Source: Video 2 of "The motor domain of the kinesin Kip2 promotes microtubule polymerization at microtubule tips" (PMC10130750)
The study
The authors image living budding yeast and use purified proteins to ask how Kip2, a motor that walks along microtubules, affects microtubule growth, which of its domains matter, and what part its binding partner Bik1 plays.

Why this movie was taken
It follows a Kip2 fragment without the motor domain (Kip2-NMD, residues 504-706) tagged with mNeonGreen. The same cell carries Spc72-GFP, which marks the spindle pole bodies (SPBs), where cytoplasmic (astral) microtubules are anchored. Both tags are green and appear together in one greyscale panel, so brightness alone does not tell them apart. Microtubules themselves are not labelled. The caption says a red arrowhead marks a microtubule plus-end; none is visible in the first and last frames. The cell is probably preanaphase. Methods: stacks of 17 planes 0.24 µm apart, shown as a projection; 80 time points, one every 1.07 s (about 85 s), played 3 times faster than real time. No printed clock. Scale bar 2 µm.

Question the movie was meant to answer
Where is the motorless Kip2 fragment in the cell, and does its location change as microtubule length changes?

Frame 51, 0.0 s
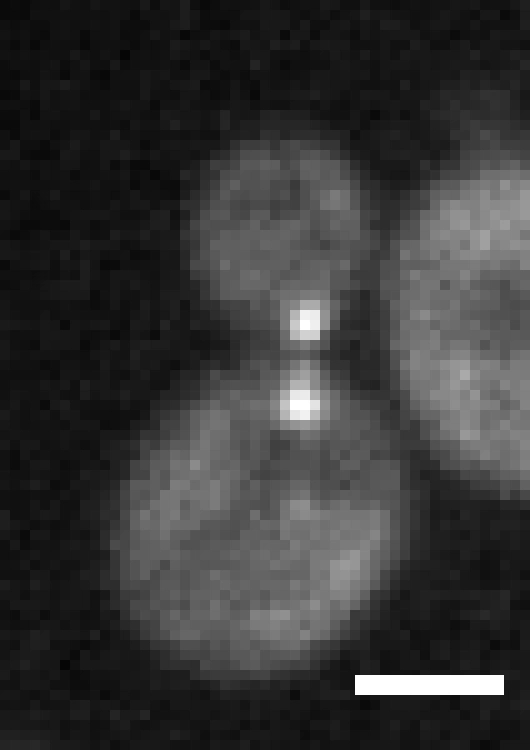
This is a budding yeast cell steering its spindle toward the mother-bud neck before dividing the chromosomes. Spindle pole bodies (SPBs) sit in the nuclear envelope, and Spc72 on their cytoplasmic face anchors astral microtubules, whose plus-ends grow, shrink and probe the bud and neck. From other work, full-length Kip2 walks to those plus-ends with Bik1, the yeast CLIP-170, and keeps microtubules long. The fragment here has no motor domain and cannot walk, so any plus-end enrichment would need another route, such as binding Bik1 or the microtubule end itself. The test is whether a focus moves as a microtubule changes length.

At the start, the cell has a well-grown bud and two compact foci about 1.1 µm apart along the mother-bud axis, one in the mother just below the neck and one at the bud side of the neck. They could be the two SPBs of a short preanaphase spindle, or an SPB and a plus-end carrying the fragment; one frame cannot decide. Faint signal reaches from the mother focus toward the neck, possibly fragment on a microtubule. The dim cytoplasmic haze is probably unbound fragment plus autofluorescence.

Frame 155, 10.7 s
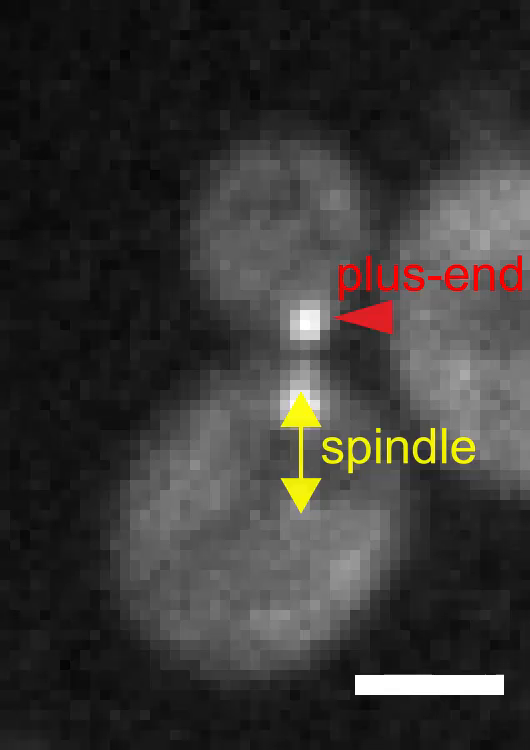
The authors' labels settle the geometry: a short spindle lies in the mother, and from its neck-facing SPB an astral microtubule reaches through the neck, with its plus-end at the bud side. The two bright foci are therefore an SPB and a plus-end, not the two SPBs I offered as one option. The second SPB is probably the faint spot deeper in the mother, about 1.4-1.5 µm from the first, which fits a preanaphase spindle.

The motorless fragment is thus concentrated at a plus-end about 1.1 µm from the SPB, since Spc72 is expected at the SPB rather than at the tip. Without its own motor, it is probably held there by a partner such as Bik1. The stronger neck-facing SPB could reflect more Spc72, more fragment, or both.

Even the background noise is unchanged, so this appears to be one time point held for labelling; it says nothing yet about microtubule growth or stability.

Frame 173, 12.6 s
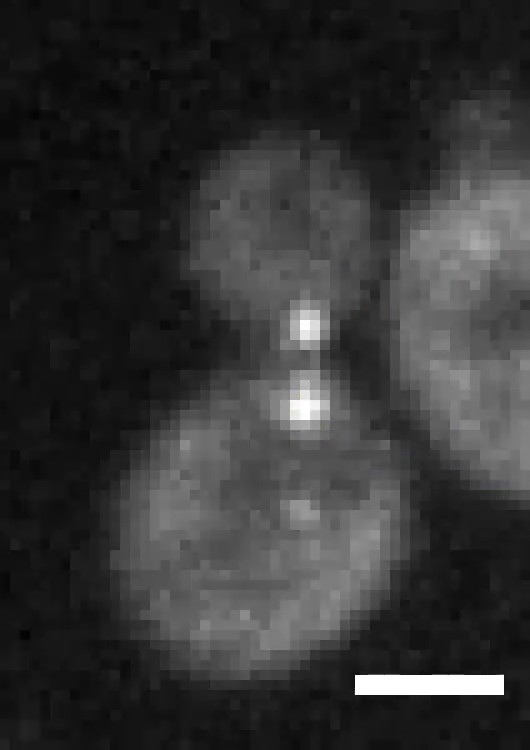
The astral microtubule is holding its length as real imaging resumes. Its plus-end focus stays at the bud side of the neck, still about 1.1 µm from the neck-facing SPB, and any shift is within about one camera pixel. The background noise has now changed, so this is a new time point, but probably only one or two acquisitions after the held image. That is too short to separate a stable microtubule from slow growth or shrinkage. It does show that the motorless fragment's tip enrichment persists into a new acquisition; small brightness changes between the two are within noise.

With the label gone, the second SPB is clear as a faint focus about 1.4 µm deeper in the mother, supporting a short preanaphase spindle aligned with the neck. It is far dimmer than the neck-facing SPB. In other work, preanaphase Spc72 favours the old SPB, which usually faces the bud, so that could explain the imbalance; extra fragment there could add to it.

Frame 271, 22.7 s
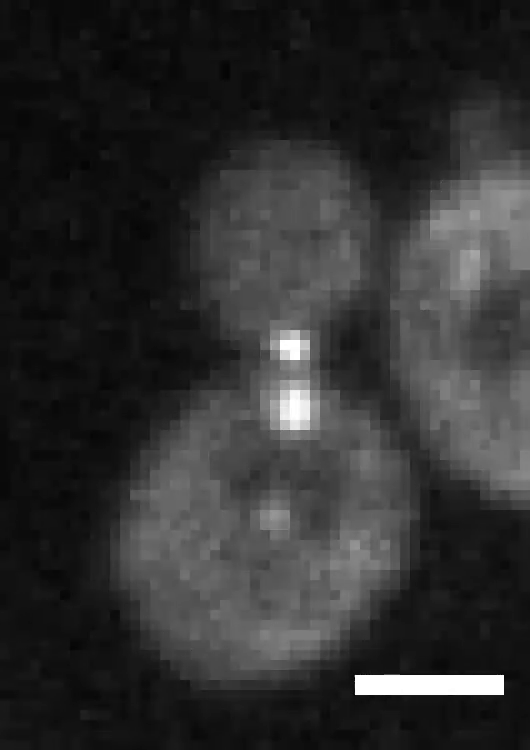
The astral microtubule has begun to shorten, and the motorless fragment stays with its end. The neck-facing SPB hardly moves while the plus-end focus draws back toward it from the bud side of the neck. This is therefore not the spindle being pulled toward a fixed tip. The path has three legs: the gap falls from about 1.1 to 0.9 µm by 15.3 s, recovers to about 1.1 µm at 19.0 s, then closes step by step to about 0.8 µm. The last leg, roughly 3 µm/min and always in one direction, is the best sign of shrinkage. The earlier dip could be a brief shortening and regrowth, with the focus following both ways, but the excursion is only about 0.2 µm and tilting of the microtubule out of the projection plane could produce it.

The focus remains compact for most of the retreat, so the fragment's attachment, possibly through Bik1, does not appear to require net growth. Retention could mean tracking the shrinking end or rapid exchange there; the movie cannot distinguish them. The neck-facing pole brightens somewhat as the tip retreats, which might be fragment arriving there or a second, shorter microtubule. The far SPB shifts sideways, but the spindle stays about 1.4-1.5 µm long, consistent with slight pivoting rather than anaphase elongation.

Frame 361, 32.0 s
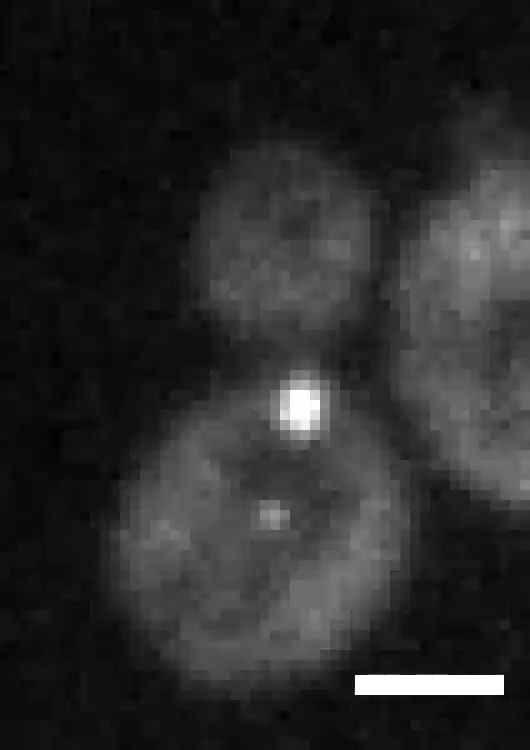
The astral microtubule is undergoing sustained shortening, and the motorless fragment rides its end back almost to the spindle. The neck-facing SPB stays nearly in place while the plus-end focus withdraws through the neck, closing the gap from about 0.8 to 0.5 µm by 28.9 s, with a short slowing near 25-27 s. The two then fuse into an elongated spot at 30.5 s and a compact one by 32.0 s. Averaged over the retreat, that is roughly 3 µm/min, within the range reported for shrinking bud-directed astral microtubules, 2.0 ± 1.4 µm/min (PMC6754230). Retreat in one direction over so many images makes shrinkage much more convincing than the tilting I allowed earlier.

The fragment therefore remains at a shrinking end without a motor of its own, probably through Bik1 or direct lattice contact; tracking and rapid exchange both still fit. Once the foci merge, the optics cannot show whether a short stub remains or the microtubule is gone. The merged spot becomes clearly brighter than the pole was before, so the fragment arrives with the end rather than being shed on the way.

The spindle keeps its length, near 1.5 µm, and its place near the neck, so losing this reach into the bud does not immediately displace it.

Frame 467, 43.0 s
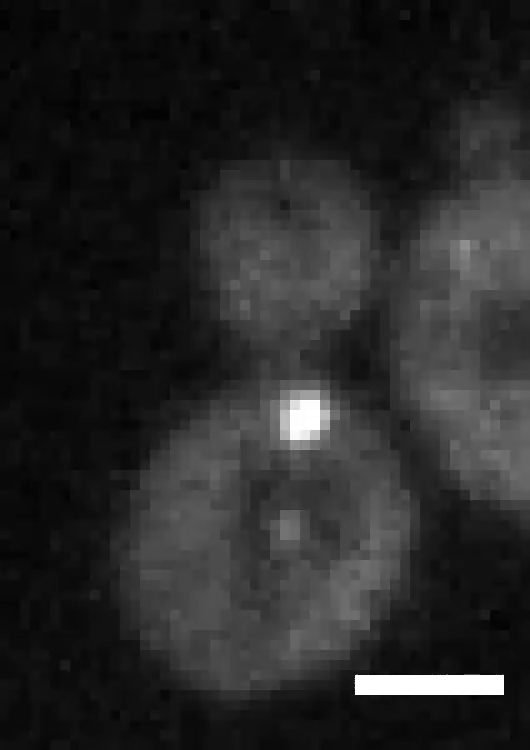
The astral microtubule has stayed collapsed to the neck-facing SPB, or to a stub too short to resolve. For about 12 s, no plus-end focus separates from that pole. The shared spot changes shape only slightly from moment to moment, and nothing re-enters the neck. Rapid shrinkage has thus given way to a pause, a complete loss, or slow regrowth: at a typical yeast rate of 1-2 µm/min (PMC6754230 reports 1.4 ± 1.1), a new microtubule would gain only 0.2-0.4 µm in this time, still hidden in the spot.

Much of the motorless fragment probably stays at the pole or on a stub there. The spot's centre is saturated, but its unsaturated flank remains about half again as bright as before the foci merged, once the slow fading of the cytoplasm is allowed for. Prompt dispersal into the cytoplasm would have returned the pole to its earlier level. Whether the fragment binds the SPB itself or a microtubule end beside it cannot be told.

The spindle remains 1.35-1.5 µm long and pivots slightly, while the small shift of both poles away from the bud partly matches drift of the whole cell. It remains preanaphase, with no obvious retreat from the neck.

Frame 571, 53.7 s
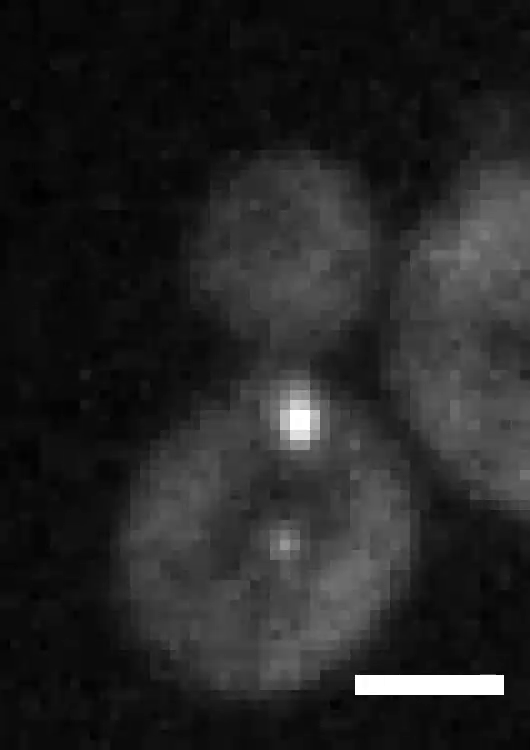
The neck-facing SPB is probably beginning to extend a short astral microtubule again, and the motorless fragment moves outward with it. The pole stays broad and bright until about 48.6 s, then weakens within one or two images at about 49 s, while the cytoplasm fades only gradually. A dim extension appears on its neck side at the same time and lies about 0.4 µm from the pole's centre by 53.7 s. That timing favours redistribution of some fragment from the pole to a growing stub over bleaching alone, although some may also be lost to the cytoplasm, and Spc72-GFP in the same spot prevents a clean measure.

The extension stays close to the limit of resolution and no separate plus-end focus has emerged, so a stub swinging into view, rather than growing, is also possible.

The poles sit slightly farther apart, about 1.6-1.7 µm against 1.4-1.5 µm. A change this small could be spindle tilt or breathing, and is far from anaphase elongation. The spindle still holds its place near the neck.

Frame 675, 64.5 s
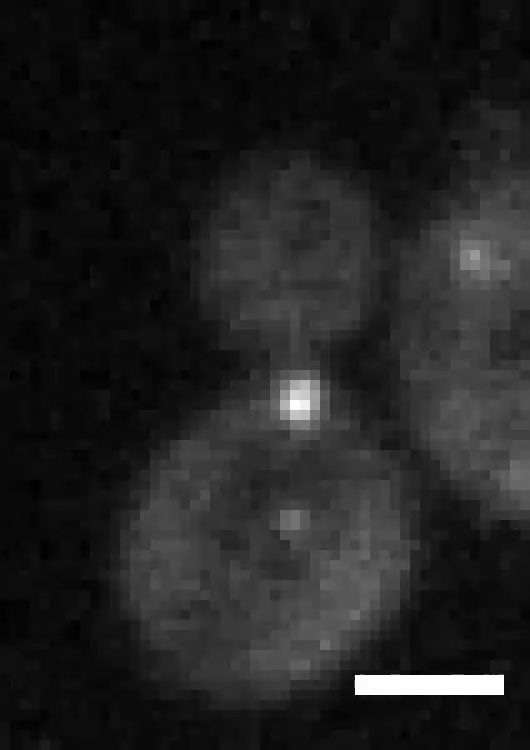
The neck-facing SPB now carries a short astral microtubule, or something very like one, with the motorless fragment on it. A neck-side shoulder persists in nearly every image from 53.7 to 63.2 s, swings from one flank to the other, and reaches farthest at 61.4 s, about 0.5 µm from the pole and up to the neck. A pivoting, slowly lengthening stub fits best; in other work yeast astral microtubules pivot around the SPB as they search for the cortex (PMC3983083). The shoulder looks almost absent near 58.7 s, which could be pivoting or brief shortening. It then vanishes between 63.2 and 65 s, leaving a compact, dimmer pole at 64.5 s. So fast a loss suggests collapse, detachment of the fragment, or a swing out of view. A faint streak across the neck appears only in the image at 64 s and is probably noise.

The whole spindle also moves about 0.2 µm toward the neck between 53.7 and 55.5 s and stays there while the cell outline holds still. The poles remain about 1.6-1.7 µm apart, so this is translation, not anaphase elongation. It coincides with the shoulder, so pulling on that microtubule, by Myo2 through Kar9 or by dynein, could explain it; so could random nuclear movement.

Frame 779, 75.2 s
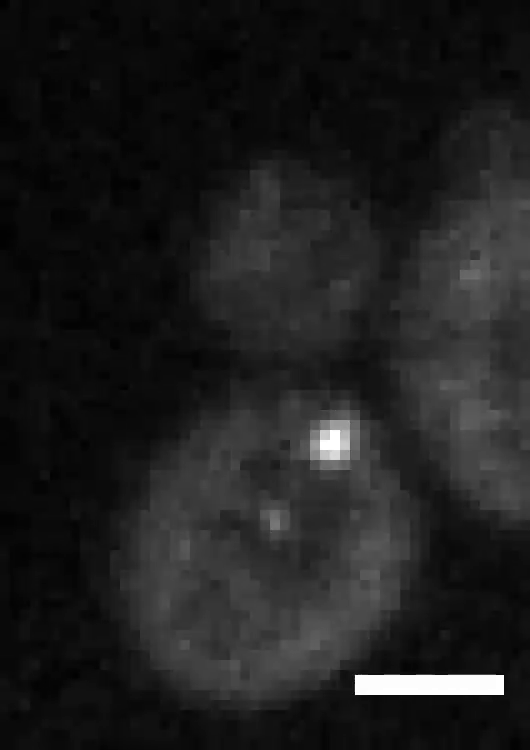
The spindle is losing its alignment with the mother-bud axis soon after its neck-side microtubule stub disappears. From about 66 s, within a few seconds of that loss, the neck-facing SPB backs away from the neck and swings toward the mother's flank, moving about 0.7 µm in a fairly steady drift. The far SPB lags, then shifts about 0.2 µm the opposite way, mostly after 69.8 s. The spindle has therefore turned by roughly 30-35°, while the cell outline barely moves. This reverses the earlier move toward the neck, and the order of events fits lost anchorage to the bud or neck, though one coincidence does not prove it. Pulling from the mother cortex, a microtubule pushing against the neck region, or nuclear relaxation could also drive it; none is directly visible.

The poles' projected separation falls from about 1.6 to 1.3 µm, probably because the spindle tilts out of plane.

No plus-end focus or shoulder emerges. The pole brightens again at 66 s, so its dimness at 64.5 s was not lasting loss of the fragment; fragment returning with a collapsed stub could contribute, as could the pole moving back into focus.

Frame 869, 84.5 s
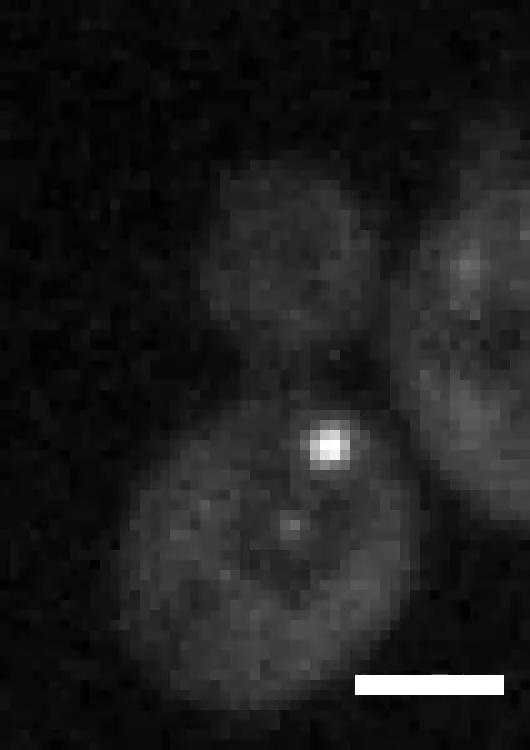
The spindle's swing has stalled in the mother, and the neck-facing SPB still has no resolvable astral microtubule. That pole wanders by about 0.1 µm, apart from one brief step of about 0.2 µm toward the neck at 79 s that reverses at once, and makes no net return. The far SPB shifts about 0.2 µm sideways, mostly after 81.4 s, undoing some of the earlier tilt. This fits a weakly tethered nucleus relaxing or jostling better than a sustained pull, though a force from a dim microtubule remains possible. The poles' projected separation varies between about 1.2 and 1.5 µm, probably through tilting, so the cell remains preanaphase.

The pole stays compact and bright, with Spc72-GFP and possibly some retained fragment, and no focus re-enters the neck. Over the whole movie, the motorless fragment sits at a plus-end and follows it during shortening until it merges with the SPB, stays concentrated there, and probably rides out again on a short stub that is later lost. That stub never resolves into a separate plus-end focus, so following of a growing end is suggested but not shown, and the movie cannot tell whether Bik1 holds the fragment there.

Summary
In budding yeast, astral microtubules anchored at the SPBs reach into the bud and help position the spindle. Full-length Kip2 walks to their plus-ends and promotes growth; the fragment here cannot walk. From 0 to about 12 s the movie holds a single labelled time point: the neck-facing SPB carries a microtubule about 1.1 µm long that passes through the neck, with a bright focus at its plus-end. The gap dips to 0.9 µm and recovers by 19.0 s, then closes at roughly 3 µm/min. The focus retreats with the end while the SPB stays nearly in place, and the two merge by 32.0 s. The merged spot stays about half again as bright as the pole was before until about 49 s, then weakens as a neck-side extension appears. This probable short microtubule pivots, reaches about 0.5 µm at 61.4 s and vanishes by 65 s, without ever forming a separate plus-end focus. The spindle moves slightly toward the neck while the extension is present. From about 66 s the neck-facing SPB swings toward the mother's flank, then stalls by 84.5 s. The poles stay about 1.2-1.7 µm apart, so the cell remains preanaphase.

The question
Partly answered. The motorless fragment sits mainly at a microtubule plus-end, with weak haze in the cytoplasm (0.0 and 12.6 s). Its location does change with length: as the microtubule shortens, the focus follows the end back to the SPB (19.0-32.0 s) and much of it stays there. Staying at a shrinking plus-end therefore does not require a motor domain on the fragment itself. In other work, full-length Kip2 that cannot hydrolyse ATP gathers at the SPBs instead of the plus-ends (PMC6754230), so removing the motor domain and disabling it are not equivalent. Whether the fragment also binds the SPB is unresolved, because Spc72-GFP shares the signal. Growth is only hinted at, by the recovery at 15-19 s and the stub at 49-63 s. One clear shortening event in one cell, with microtubules unlabelled, does not show whether Bik1, the lattice or endogenous Kip2 holds the fragment there.

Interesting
1. The fragment seems to wait at the pole and leave again on a new stub. The merged spot is brighter than the pole was from 31 to 49 s, then drops abruptly as the neck-side extension appears, while the cytoplasm fades only slowly. Confidence is moderate: saturation, focus and an unresolved stub also matter. Spc72 in a second colour with unsaturated imaging would separate them.

2. No long microtubule regrows from this pole for the roughly one minute after the collapse; the one extension stays near 0.5 µm and is lost. Cells lacking Kip2 have very short astral microtubules (PMC4657329), so motorless Kip2 may support growth poorly, or regrowing ends may carry too little fragment to see. The absence of a bright new focus is fairly certain; the cause is not. Labelled tubulin, with wild-type and *kip2Δ* cells as controls, would test this.

3. The spindle swings away from the neck within a few seconds of losing the short stub, yet it held its place for the half minute after the long microtubule collapsed. A short microtubule at the neck may have been enough to tether it, or the nucleus may simply wander. The movement and its order are clear, the causal link weak. Many cells should be aligned to the moment the stub is lost, with labelled tubulin and with dynein or Kar9 removed.

